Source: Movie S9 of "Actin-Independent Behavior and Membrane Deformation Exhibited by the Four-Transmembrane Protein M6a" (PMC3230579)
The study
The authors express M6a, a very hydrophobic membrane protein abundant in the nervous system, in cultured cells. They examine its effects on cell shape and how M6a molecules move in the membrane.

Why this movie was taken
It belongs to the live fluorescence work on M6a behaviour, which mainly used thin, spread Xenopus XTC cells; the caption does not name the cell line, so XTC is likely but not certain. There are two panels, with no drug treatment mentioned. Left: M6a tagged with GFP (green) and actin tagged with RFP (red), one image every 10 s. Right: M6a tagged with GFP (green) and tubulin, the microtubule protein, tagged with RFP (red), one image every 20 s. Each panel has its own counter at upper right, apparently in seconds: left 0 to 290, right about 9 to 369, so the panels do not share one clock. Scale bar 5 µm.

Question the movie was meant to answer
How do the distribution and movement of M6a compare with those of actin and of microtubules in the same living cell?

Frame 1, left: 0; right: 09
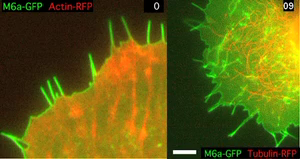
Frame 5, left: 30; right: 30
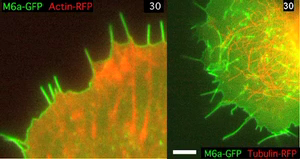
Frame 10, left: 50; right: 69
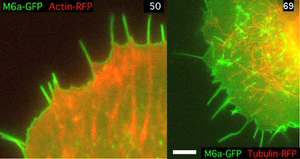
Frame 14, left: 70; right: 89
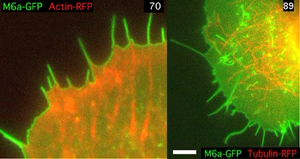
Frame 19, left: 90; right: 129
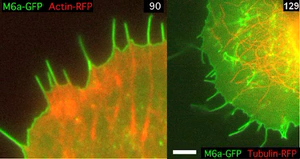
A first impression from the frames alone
Actin assembly appears to alternate between two neighbouring margin territories. Seen: actin-RFP is strongest behind the step at left 0-50 s, then behind the filopodial cluster at about 70-110 s. It returns to the step side as the large patch at about 150-220 s. It spreads behind the lower margin from about 240 s, then reappears as the shoulder wedge at 280-290 s. The notes treat these as separate patches, but together they resemble seesaw activity that returns to the step side after very roughly 100-150 s. Sheet advance, spike birth and bay opening partly follow these shifts. Inference: this could be a travelling or excitable actin wave, or competition for monomers or nucleators. Only about two cycles are seen, the lower and shoulder regions overlap at the end, and whether M6a matters is unknown.

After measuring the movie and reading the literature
Actin brightening alternates between neighbouring stretches of cell edge
In the one cell that could be checked, actin brightened behind one stretch of the edge while it dimmed behind a neighbouring stretch, then swapped over about 100 seconds, in less than two full cycles; the cause is untested and it resembles ordinary irregular edge activity.

The tests that would settle the cause cannot be run here: there is one actin-labelled cell, followed for 290 s, with no M6a-free actin control and no Arp2/3 or Rac reporter. None of the three other movies opened shows actin. What follows is about 1 of 1 cell and about 1.5 cycles.

The alternation itself is real. In fixed boxes, actin at the step side is high at 10-40 s, low at 80-120 s and high again at 200-220 s. Behind the filopodial cluster it peaks at 80-90 s, bottoms at 200 s and rises again from 230 s. Counting only pixels that are always inside the cell, the two are on opposite sides of their means at 26 of 30 time points, with r = -0.83, and opposed in both halves. Shifting the boxes or dividing by GFP does not remove it. Stress-fibre and interior boxes vary only 3%, against 10-14% in the patches. The closing shoulder wedge is doubtful, because it lies at a fold bright in both colours.

Several measurements weaken any stronger reading. The signals are slow, so there are about 2.5 effective samples. Phase-randomised p is 0.014, and 0.017 search-wide, but the 30 s changes give 0.08-0.10. Of similarly spaced box pairs in the cell, 12% are as opposed. The opposition is weak or absent in the outermost 2.6 µm and weaker with GFP-derived outlines. The third, lower patch is not significantly opposed to the step side, and cluster and step are both bright at 230-250 s. The return interval is 160-200 s, seen once per site, not 100-150 s.

Peaks run mostly in order down the margin in the first cycle, but the second step-side patch spreads upwards. The correlation map shows a hop of about 15 µm after 80-100 s rather than a smooth wave. I infer ordinary neighbouring actin bursts with partial sideways spread. Chance opposition and competition remain possible. M6a does not follow the patches; whether its expression alters them is untested.

The passages read in the source paper and its Fig. 6, the figure for this experiment, do not report it. The nearest paper opened, PMC3914813, covers repeated and laterally travelling protrusions and cites XTC edge dynamics as excitable. The XTC paper itself was not open. What is left as new is one measured pair of opposed sectors in one cell, which I score low.

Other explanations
1. Independent pulses that look opposed by chance: about 18%. For: about 2.5 effective samples; p = 0.08-0.10 for 30 s changes; 12% of similar-distance box pairs are as strongly opposed (many overlap A and B, so this is not a clean null). Against: search-wide p = 0.017; both halves opposed.

2. Competition (seesaw) for monomer, nucleator or membrane tension: about 10%. For: A and B opposed at 26 of 30 time points; margin mean spans only 142-157. Against: A and B are both above their means at 230-250 s, and the lower patch C is not significantly opposed to B (p = 0.22).

3. Thickness, folding or focus alone: about 6%. For: the shoulder fold at 250-290 s is bright and blurred in GFP too, so the last shoulder wedge is doubtful. Against: GFP does not follow actin in A, B or C, and GFP-normalised r is unchanged. A membrane label controls only partly for volume.

4. M6a drives the alternation: about 1%. No M6a enrichment follows the patches; an effect of expressing M6a is untested.

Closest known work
Nearest opened: PMC3914813 (Formation of Transient Lamellipodia), passages. Same: repeated local protrusions, some travelling laterally, lasting about 30 s to many minutes; it cites XTC morphodynamics as excitable. Differs: mainly a model; no pair of opposed sectors in the passages read. Left as new here: only a measured opposition of two sectors about 15 µm apart, in one cell for about 1.5 cycles.
- PMC3318140 (Ryan, Petroccia, Watanabe, Vavylonis 2012, XTC): not open, known only by citation; probably the closest, and antiphase there is unchecked.
- PMC4900667, passages: simulated actin sites compete through membrane tension in a neutrophil model. Same idea as the seesaw; different cell, no repeated alternation in the passages read.
- PMC10150694, passages: two neutrophil fronts compete until one retracts. One-time decision.
- PMC7380942, passages: periodic RhoA/Rac1 activity with protrusion cycles. Front-to-rear waves.
- PMC3206032, passages: ventral F-actin waves in U2OS, about 1.6 µm/min, independent of the edge; longer-lived.

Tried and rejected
- Repeated frames as the cause: removed, pattern stays.
- Drift, bleaching, illumination: stress-fibre and interior boxes vary 3%; box jitter of 6 px leaves r -0.89 to -0.74.
- Edge moving through the boxes: pixels always inside the cell give the same r.
- Common thickness or focus: GFP does not follow, except at the late shoulder fold.
- Clean travelling wave: only partial ordering.
- Edge motion leading actin: lost with GFP outlines; not claimed.
- A uniquely opposed pair: 12% of similar-distance pairs are as opposed.
- First loose mask replaced.

